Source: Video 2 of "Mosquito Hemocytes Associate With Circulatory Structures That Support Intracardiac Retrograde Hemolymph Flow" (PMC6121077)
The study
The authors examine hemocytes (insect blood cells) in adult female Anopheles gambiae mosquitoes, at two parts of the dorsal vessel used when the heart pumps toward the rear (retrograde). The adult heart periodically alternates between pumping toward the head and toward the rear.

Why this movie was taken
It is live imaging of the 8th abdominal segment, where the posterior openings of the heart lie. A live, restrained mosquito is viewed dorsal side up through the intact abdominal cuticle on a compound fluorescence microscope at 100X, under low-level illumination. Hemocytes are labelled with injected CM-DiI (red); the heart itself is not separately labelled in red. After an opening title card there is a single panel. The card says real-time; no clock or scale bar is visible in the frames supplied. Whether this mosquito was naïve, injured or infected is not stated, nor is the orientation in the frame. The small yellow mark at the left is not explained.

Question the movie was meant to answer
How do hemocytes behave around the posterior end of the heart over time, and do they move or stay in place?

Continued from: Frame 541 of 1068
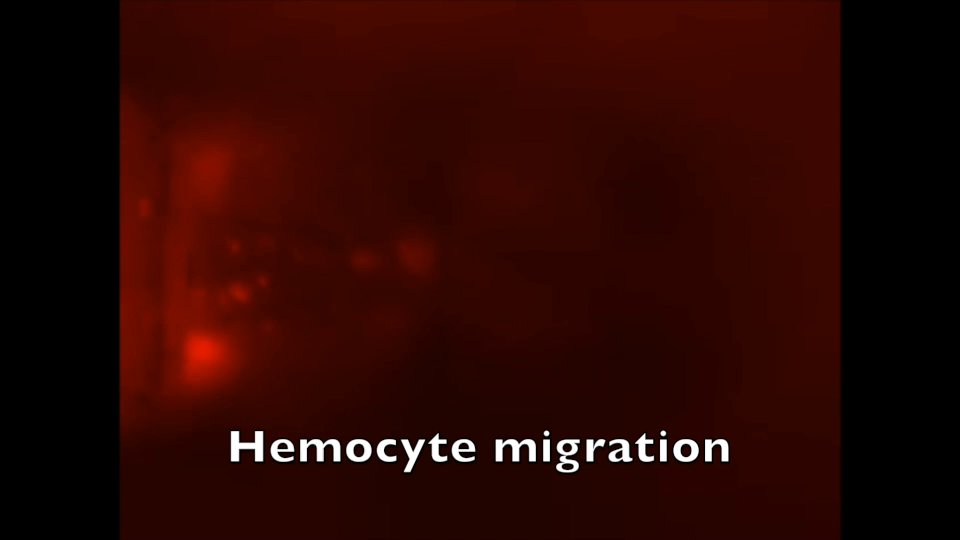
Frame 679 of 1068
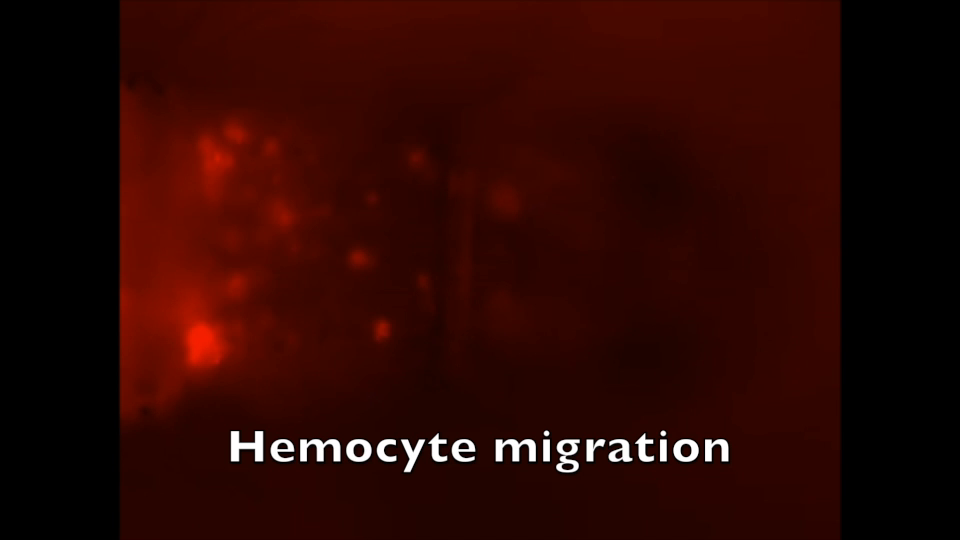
A sessile hemocyte appears to come loose near the rear of the heart and move headward, leaving its site empty. It first keeps swinging between its two resting places behind the fainter neighbour, then slides headward and sideways until it overlaps that neighbour, briefly trailing a thin tail toward its old site. It pauses there as a bright, round spot for about 70 frames, edges past, is drawn out crosswise and is gone from the spot by the last frame. The neighbour remains in place, so the two did not merge. The brightening could be the cell rounding up, but it probably also reflects overlap and focus.

The shift is too fast for crawling, so moving hemolymph or the beating wall probably carried the loosened cell. A new blurred signal farther headward is probably that cell, though the jump falls between two views. The larger groups hold their arrangement, so the release is selective. Pumping direction remains unknown.

The swinging continues unbroken from the earlier part of this clip into the release, so the rocking was probably the tethered prelude of this same cell rather than a simple tug on the wall.

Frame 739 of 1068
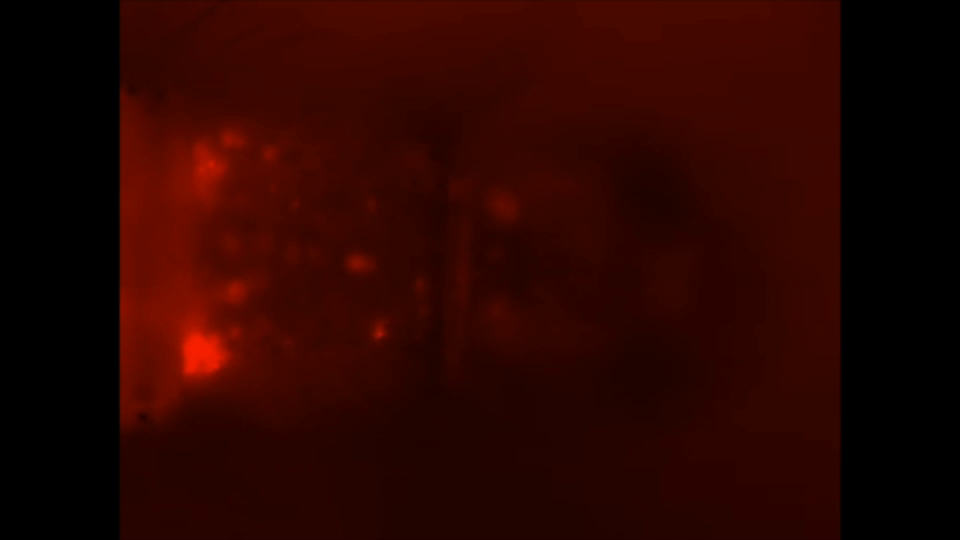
The loosened hemocyte keeps travelling headward in a stop-and-go way, and then disappears from view, which strengthens the case for release. The blurred signal ahead of the empty site drifts away from the midline, briefly looks elongated, and pauses as a compact spot. Within the next ten frames it jumps headward and back toward the midline, creeps on, fades at the head end of segment 7 and is gone.

The jump is too fast for crawling, so hemolymph flow probably carries the cell. The alternation of jumps and pauses need not mean sticking: in other work, each rearward heartbeat discharges a bolus into the posterior abdomen, so hemolymph outside the heart moves headward in discrete pulses [PMC2944847]. Snagging or brief re-adhesion remains possible. Its sideways wandering fits the hemocoel outside the heart better than the narrow lumen, where a cell should follow the midline. It may have sunk out of focus or passed under the glow there, so its fate is unknown.

The large groups, the former neighbour and the segment 8 spot stay put, so these cells are probably sessile. A spot near the segment 7-8 border fades in place, more likely from focus than release. Headward travel outside the heart makes rearward pumping likely, because forward pumping is reported to drive extracardiac flow mainly rearward, but no heart wall is seen to prove it.

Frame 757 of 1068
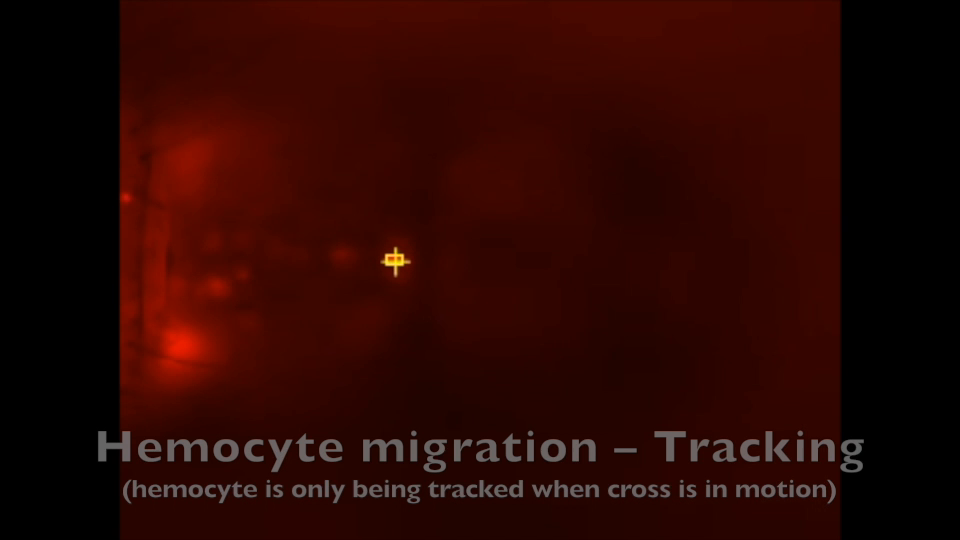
The hemocyte did not return to its site. The clip fades out and starts again from its opening view, in the same animal, now labelled for tracking. The large group and the smaller spots toward the head keep their relative places but sit slightly headward as a set. Sharp cuticle folds again point to a shallower focus, so the softer groups and the missing segment 8 spot do not mean cells detached or left.

The authors' cross sits just ahead of the segment 7-8 border, immediately behind the fainter neighbour. Relative to that neighbour, this is close to the site I saw empty out, so the cell I followed is probably the one they treat as released, although the symbol hides most of the signal beneath it. The cross has scarcely moved, so by their caption little or nothing is being tracked yet; a repeat showing gives no new evidence on release, heartbeat or pumping direction. If we agree, the cross should swing beside the neighbour, then leave this site and advance headward in bursts while the neighbour stays.

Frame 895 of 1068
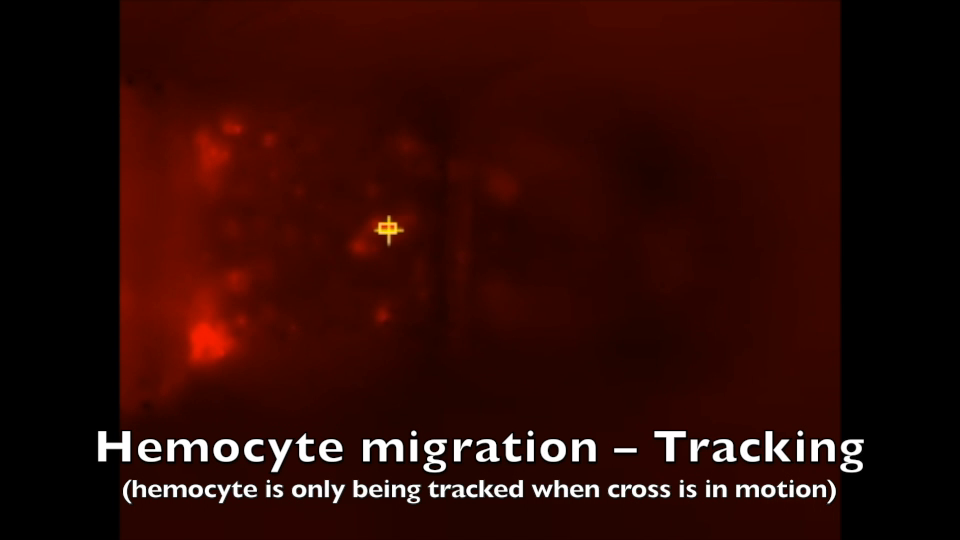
The hemocyte the authors track has not yet been released: it swings toward its fainter neighbour and back several times, as a cell held on moving tissue would. The cross first moves headward and sideways until it nearly touches the neighbour, flicks away and returns, swings rearward across to the other side, comes back, drops away again and finally draws near once more. The groups nearer the head shift rearward together and show no such swing, so body movement explains only part of it. The contracting rear of the heart, or flow pulling on a still-tethered cell, probably explains the rest. The picture refreshes only about every eight frames, too slowly to count beats, so pumping direction stays unknown.

The large groups sharpen and segment 8's spot reappears as focus deepens. A second spot shows briefly on the far side of the tracked position, but it lies where the cross stood one step earlier or will stand next. It is therefore probably the same hemocyte recorded twice in one exposure as it swings, not a companion that departs.

This is the first showing's rocking seen again, now with the authors treating it as the movement of one cell. Their tracking supports tethered rocking as the reading of the candidate's back-and-forth movement.

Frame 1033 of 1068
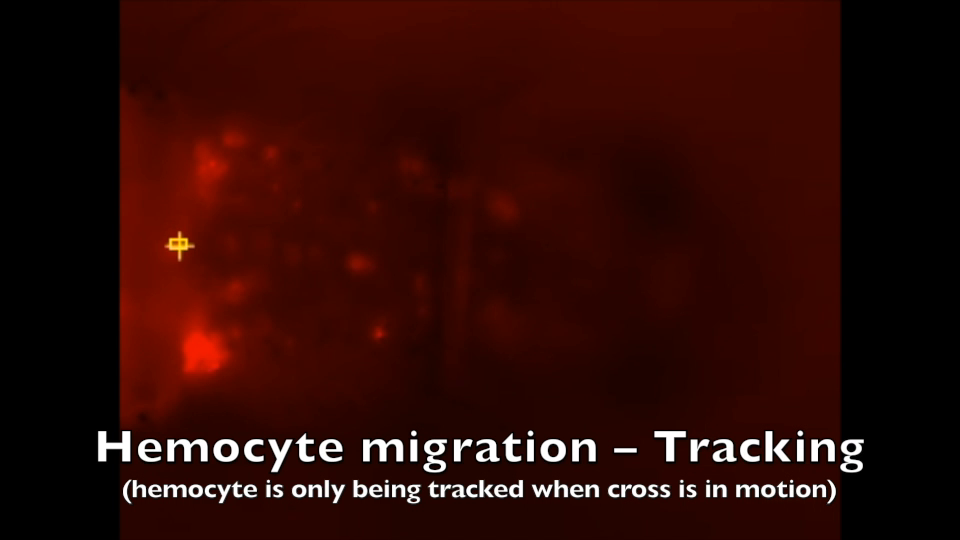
The sessile hemocyte lets go and is carried headward. It first lingers against its fainter neighbour as one bright, round signal for about 70 frames, then appears stretched as it edges past. Within the next 23 frames it is a compact spot well ahead, toward one side, while the neighbour stays behind beside an empty site. The stretching could be the last adhesions pulling out under flow, or just motion blur. Such a jump is too fast for crawling, so hemolymph probably sweeps the freed cell along.

The authors' cross follows the same route but at times runs slightly ahead of the visible cell, probably an overlay timing offset. It now stands near the midline at the head end of segment 7, where the cell itself is hidden by the symbol and the glow; in the untracked showing a compact signal reached this same place before fading.

The large groups and segment 8 spot hold, so release is selective. This is the same event seen in the first showing, not a second release: the rocking I called tethering was the prelude to it. The sideways detour still favours travel outside the heart, where headward flow would be expected during rearward pumping, without proving that direction.

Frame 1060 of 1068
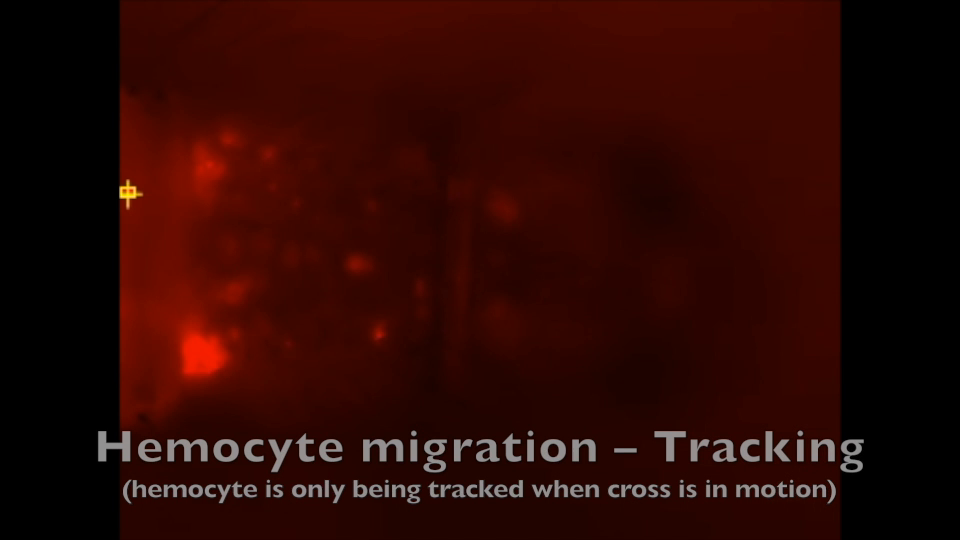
The released hemocyte probably continues headward out of view, but only the authors' tracking shows this last leg. The cross first moves sideways from near the midline without gaining ground headward, then runs headward to the edge of the field in the next step and stops there. No distinct cell shows beneath it through the glow. That ending therefore marks the limit of the view, not re-attachment. Such a path suits passive carriage in hemolymph around tissues in the hemocoel better than transit inside the narrow heart, though pumping direction remains unproven.

The former neighbour, the large groups and the segment 8 spot stay in place, so most hemocytes here behave as sessile while one re-enters circulation. A spot near the segment 7-8 border fades in place exactly as in the first showing, because this is the same footage, so it counts as one event and not two. What loosened the cell's grip remains unknown.

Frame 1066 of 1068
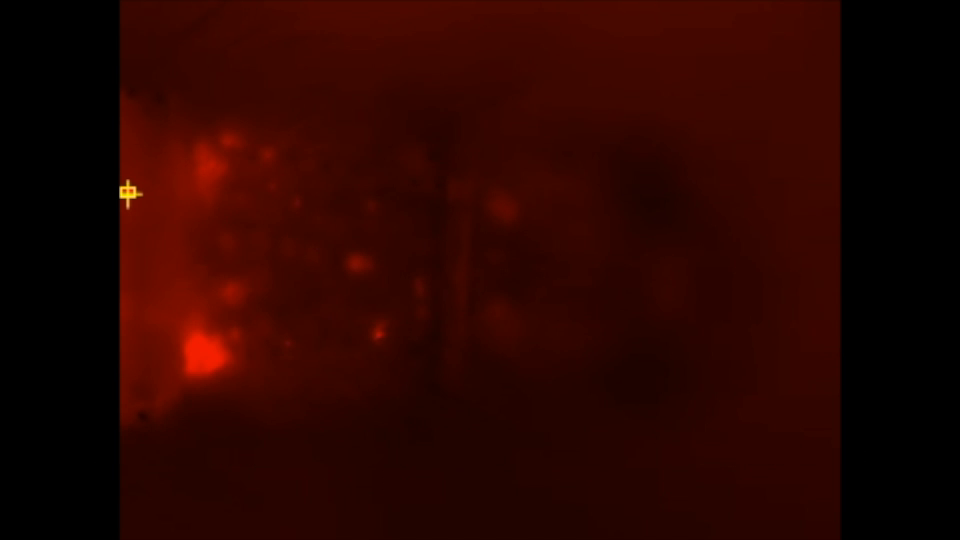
The remaining hemocytes behave as sessile cells to the end: the former neighbour, the large groups toward the head and the segment 8 spot all keep their places, and no cell has refilled the released hemocyte's site. The cross stays where it stopped at the edge of the field, so the freed cell's fate is unknown.

One soft signal beside the largest group goes from stretched to rounder within about three frames, while the group shifts only a little. Relaxation of the tissue beneath attached cells could explain this, but so could a focus change, since faint spots nearby also dim.

Taken together, the recordings support a mostly fixed population near the heart's outlet that exchanges some cells with the circulation. The release is seen directly. The exit is seen at its end, as a hemocyte appearing abruptly beside the segment 7-8 border, while its passage down the heart rests on a faint streak and the authors' tracking. Neither recording shows what loosened the cell. Rearward pumping in the second is likely from the headward flow outside the heart, but unproven.

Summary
The mosquito heart drives hemolymph through an open body cavity. When it pumps rearward, fluid leaves by the excurrent openings in segment 8. Hemocytes ride this flow or sit attached to tissue.

Frames 1-235 show titles and a held still. In the first recording, shown once plain (about 243-281) and once tracked (287-325), most labelled cells keep their arrangement while one hemocyte is flushed out. At 267 a faint streak lies along the heart, and by 271 a round cell sits beside the segment 7-8 border where none lay before. The tracked repeat gives the same route, with the cross turning aside by 315. That is too fast for crawling, so hemolymph carried the cell, which then stays near the border until the fade.

In the second recording, one hemocyte near the rear of the heart swings between two places beside a fixed neighbour (442-585), through an abrupt lurch of the abdomen at 541. It overlaps the neighbour from about 593, leaves by 679 and moves headward in bursts until lost after 723. Frames 751-1066 repeat this footage with tracking, so there is one release, not two. The neighbour and large groups remain through 1066. Focus changes explain several spots that appear or fade.

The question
Hemocytes near the posterior heart do both: most stay in place, while a few move with the hemolymph. The movie answers this partly. Staying is clear in 441-739, where the large groups and the neighbour hold through repeated small movements and one large lurch, although such a short clip cannot show long-term attachment. Release of one hemocyte is well supported in 593-679, and its headward travel in 679-723, though some jumps fall between views. Exit is supported by the cell appearing beside the border at 271 and 315, although the opening itself is not seen and the passage down the heart is only a streak plus the authors' cross. Pumping direction is inferred as rearward in the first recording. In the second it is likely rearward, because extracardiac hemolymph is reported to move headward in pulses during rearward beating [PMC2944847], but unproven. Release from the heart's outer surface cannot be confirmed without a heart label.

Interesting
First, the released hemocyte swings, lingers against its neighbour and looks stretched before leaving, while the neighbour stays. Adhesion may differ between cells and fail under flow or heart movement. I am fairly sure of the sequence, less sure of the cause. The recording refreshes only about every eight frames, so fast swings can record one cell twice. High-speed imaging with labelled heart muscle, and knockdown of candidate adhesion proteins, would test this.

Second, the freed cell strays sideways and pauses on its way headward. Pulsed discharge from the heart could explain the pauses, and so could snagging or brief re-adhesion. I am moderately sure of the path and unsure of the cause. Inert fluorescent beads beside labelled hemocytes, timed against the heartbeat, would separate pulsed flow and obstruction from adhesion.

Third, large hemocyte groups lie on both sides of the midline toward the head end of segment 7 in the second recording, whereas few distinct cells show near the outlet in segment 8. A paired structure or slow flow might retain them, but this is one animal and focus limits the count. Dissection with muscle and tracheal labels, and counts across many mosquitoes, naïve and infected, would test it.

